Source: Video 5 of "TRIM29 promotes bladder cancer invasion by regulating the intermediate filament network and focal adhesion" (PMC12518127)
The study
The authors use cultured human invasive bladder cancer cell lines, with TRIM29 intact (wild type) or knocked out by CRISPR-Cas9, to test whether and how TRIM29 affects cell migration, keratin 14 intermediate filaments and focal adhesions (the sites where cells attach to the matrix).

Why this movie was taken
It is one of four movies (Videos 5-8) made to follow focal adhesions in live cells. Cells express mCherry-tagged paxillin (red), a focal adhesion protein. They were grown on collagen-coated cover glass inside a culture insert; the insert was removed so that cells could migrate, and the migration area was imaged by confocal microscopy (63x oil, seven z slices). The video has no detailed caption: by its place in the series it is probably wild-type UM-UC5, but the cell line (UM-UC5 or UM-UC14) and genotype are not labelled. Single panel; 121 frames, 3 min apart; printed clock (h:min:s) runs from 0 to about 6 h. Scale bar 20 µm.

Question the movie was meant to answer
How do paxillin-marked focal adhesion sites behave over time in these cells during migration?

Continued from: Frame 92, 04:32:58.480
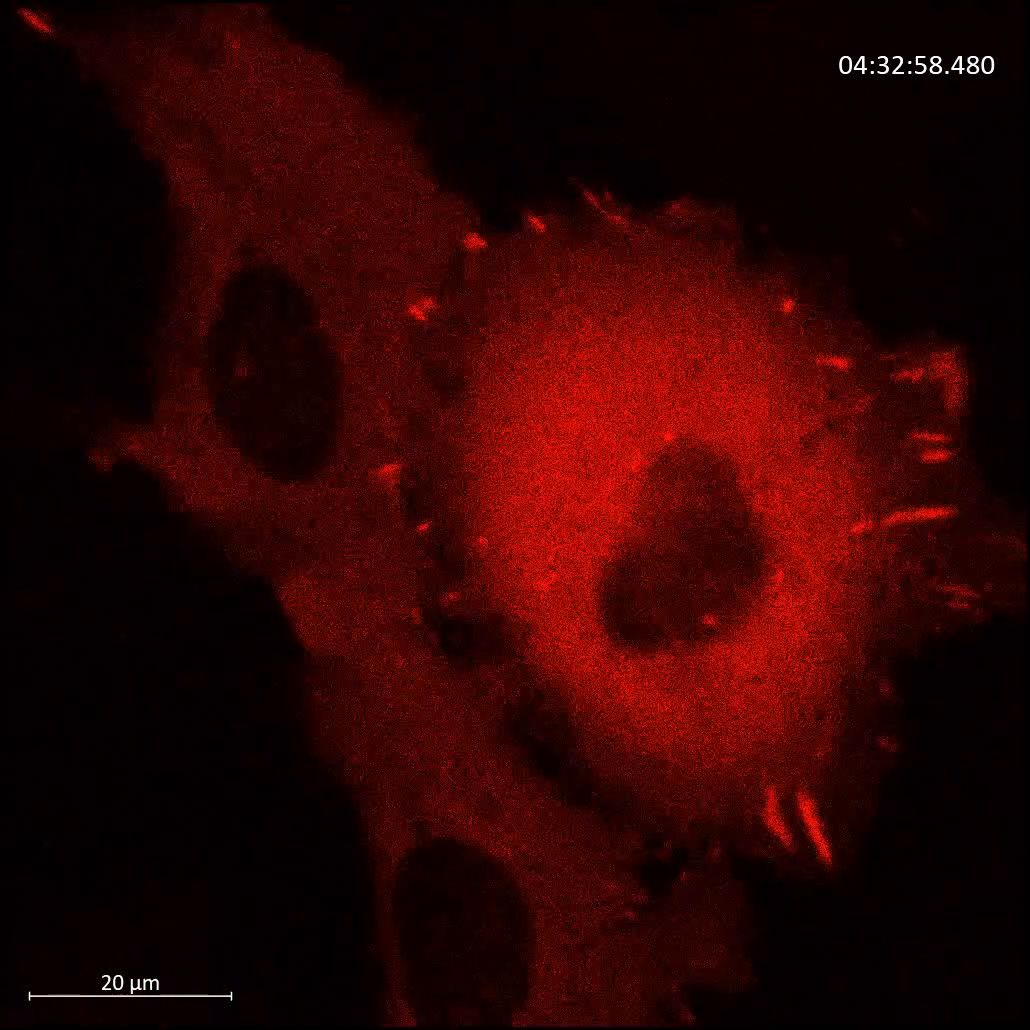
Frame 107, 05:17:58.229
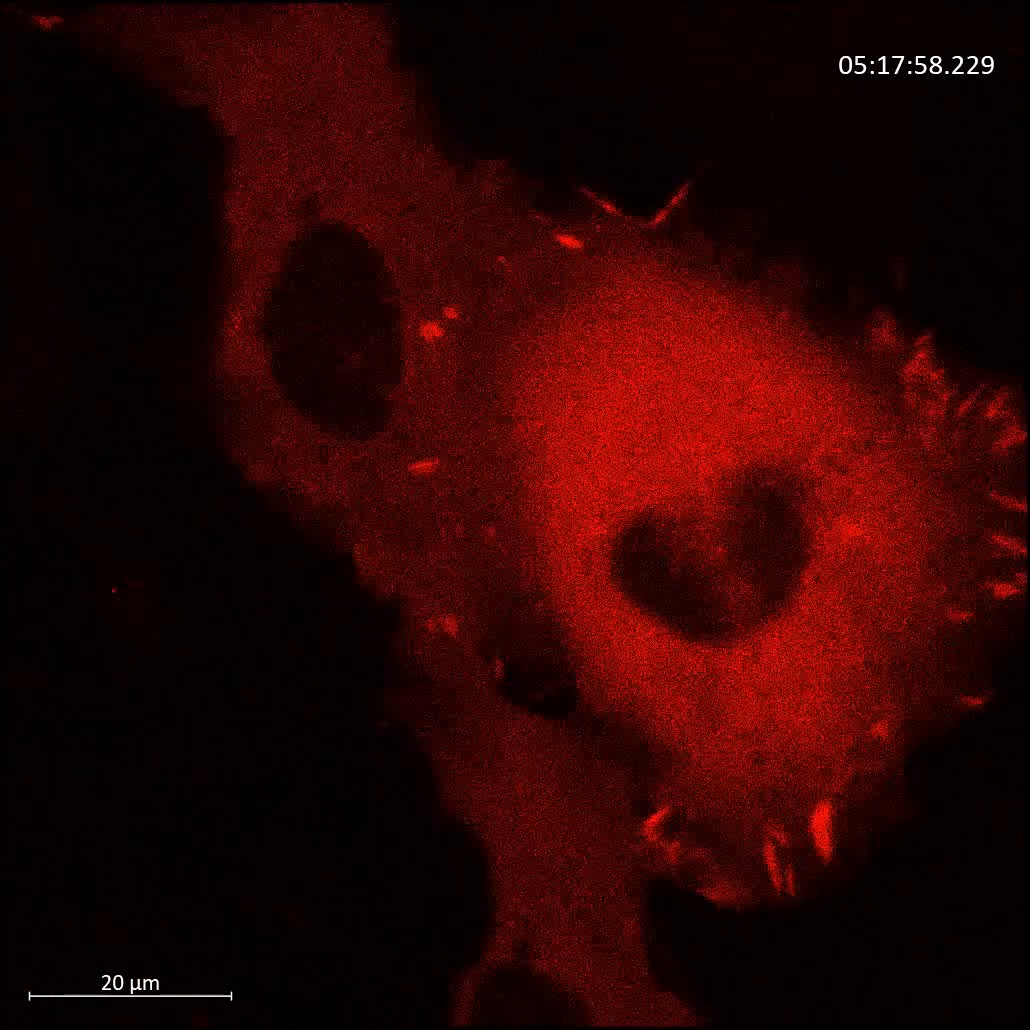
The cell secures its front on fresh anchors while its nucleus slows and folds. The longest front adhesion, fixed until now, shortens from its inner end and is gone by about 4 h 54 min, while short new adhesions line the margin up to about 7 µm ahead, near the field's limit. The cell is probably moving its grip forward by assembling new contacts rather than sliding old ones. The corner lobe matches this: its ruffles give way to a cluster of small adhesions, then ruffle again.

The nucleus advances only about 3 µm, and its shallow indentation deepens into a cleft, mostly between 4 h 57 min and 5 h 06 min, then begins to fill again. Paxillin-rich cytoplasm fills the notch; cytoskeletal pressure or a centrosome there might cause it, but neither is labelled.

On the side flank, a lobe extends by about 5 h 12 min and collapses within 6 minutes, while a thick adhesion beside it persists.

The upper follower's nucleus moves about 7 µm, and the gap behind the leader shrinks to a small hole. The lower follower keeps to its earlier oblique course, its nucleus moving about 8–9 µm and partly leaving the field while its lobe withdraws. Both followers are now moving faster than the leader's nucleus.

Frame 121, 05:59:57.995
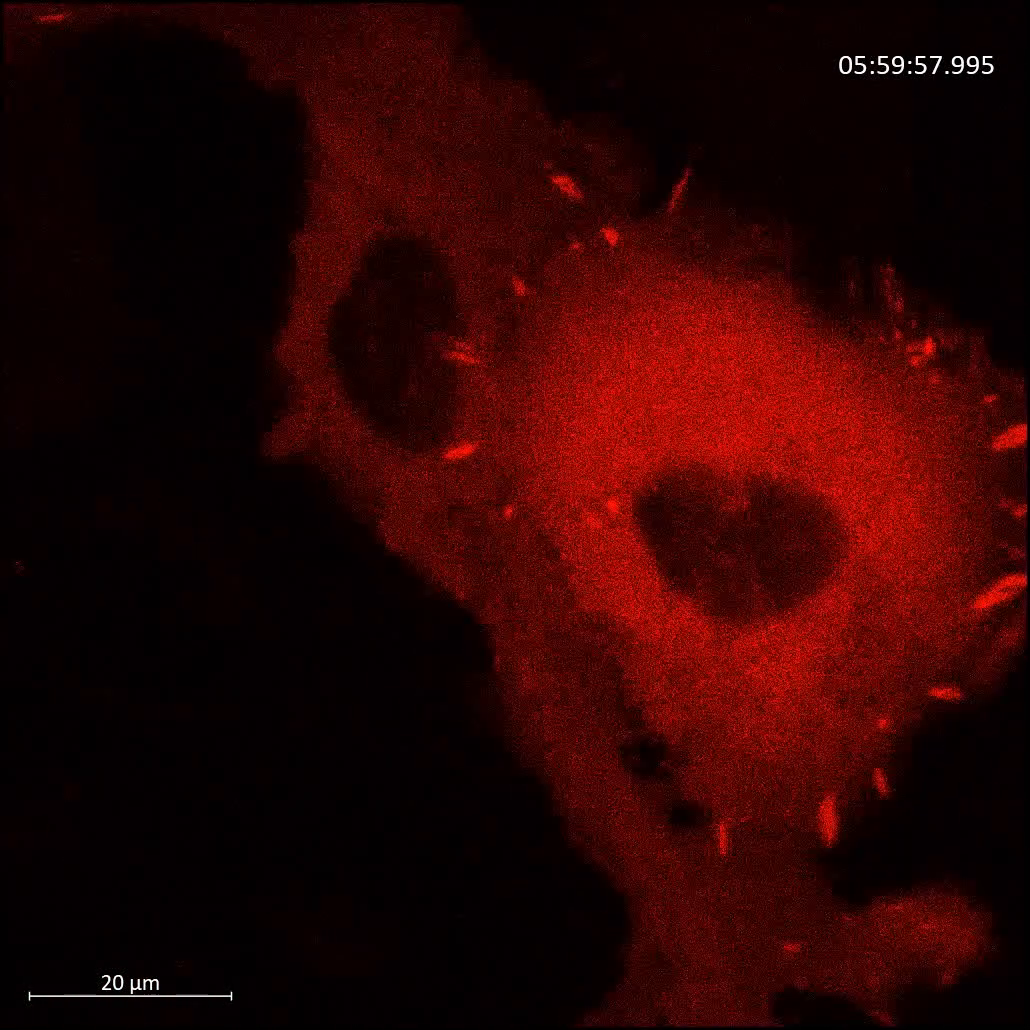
The leader concentrates its front grip into fewer, larger anchors while its side flank gives up most of its grip, and the lower follower closes in. Two front contacts enlarge strongly: one appears at about 5 h 24 min, and the other grows from about 2–3 µm to at least 5 µm, mostly by 5 h 45 min, as expected if actomyosin pull recruits more paxillin. The contacts between them shrink after a ruffle passes there at about 5 h 30 min. The nucleus advances only about 2–3 µm. Its cleft nearly closes by 5 h 24 min, partly reopens around 5 h 36 min and is shallow again by 6 h, so the folding was a reversible, repeated deformation.

On the side flank, ruffles resolve into a row of slender adhesions by about 5 h 39 min. Most then shrink and vanish by 6 h as the follower reaches this edge, while the thick adhesion stays almost fixed but thins. Contact may promote this disassembly, but ordinary turnover could also explain it.

Rear contacts shift forward about 4–5 µm, and the upper follower's nucleus about 6 µm. The lower follower turns toward the leader with a new lobe, leaving two small gaps. With genotype unlabelled, this cycle cannot be assigned to TRIM29.

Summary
A bladder cancer cell crawls over collagen by renewing its front anchors while dragging and releasing its rear ones. Integrin adhesions link the matrix to contractile actin; mCherry-paxillin shows where they form, enlarge and dissolve. The nucleus travels about 44 µm in 6 h, unevenly. Barely labelled cells touch the tail and one flank from the start, so the cell moves at the front of a group rather than alone.

Up to 2 h 42 min, the cell tests several lobes, and those without lasting adhesions mostly collapse. From about 2 h 45 min to 2 h 57 min a large lamella sweeps forward; it partly withdraws, but by 3 h 15 min new adhesions hold some of the ground. The body moves fastest from about 2 h 57 min to 4 h 33 min (roughly 13 µm/h), behind elongated front anchors. After that it slows to about 4 µm/h, although some front contacts enlarge.

Rear contacts slide inward, probably under actomyosin pull, and shrink or disappear. Brighter neighbours follow from about 1 h 15 min, and small gaps open and close between the cells.

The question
In this cell, adhesions behave differently by position. Front adhesions mostly stay fixed on the collagen, elongate, then dissolve as new ones form ahead (0 to 45 min, 2 h 57 min to 3 h 24 min, 4 h 33 min to 5 h 18 min). The longest forms when a new contact ahead joins an older one, at about 3 h 45 min. Rear adhesions often slide inward, one by nearly 10 µm in the first 45 minutes. Lifetimes vary from about 15 minutes to over an hour.

The movie answers the question partly. It shows the cycle clearly in one leading cell, but overlapping neighbours and the field limit obscure some contacts. Neither genotype nor keratin 14 is shown, so TRIM29's role needs the matched movies and measured turnover rates.

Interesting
The nucleus is indented around 4 h to 4 h 20 min, smooth by about 4 h 45 min, then deeply cleft between about 4 h 57 min and 5 h 15 min. The cleft nearly closes by 5 h 24 min and partly reopens. The repeated change in outline is clear; its cause is not. Perinuclear actin, keratin or a centrosome could press there. Imaging these with a lamin marker, then inhibiting myosin or removing keratin 14, would test this.

Protrusions carrying mainly ruffles or faint dots, such as the flank lamella at about 1 h and the front lobe at about 2 h, collapse, whereas edges with fixed, elongated adhesions hold better. Maturation may set a threshold for stability. My confidence is moderate, since elongation could follow stability rather than cause it. Tracking many lobes with traction force microscopy, plus partial myosin inhibition, would separate these.

Side-flank adhesions mostly vanish as a follower arrives, between about 5 h 39 min and 6 h. Contact could promote their disassembly, but confidence is low: this is one event, and ordinary turnover fits. Comparing adhesion lifetimes at contacted and free edges, with labelled cadherin, would test it.

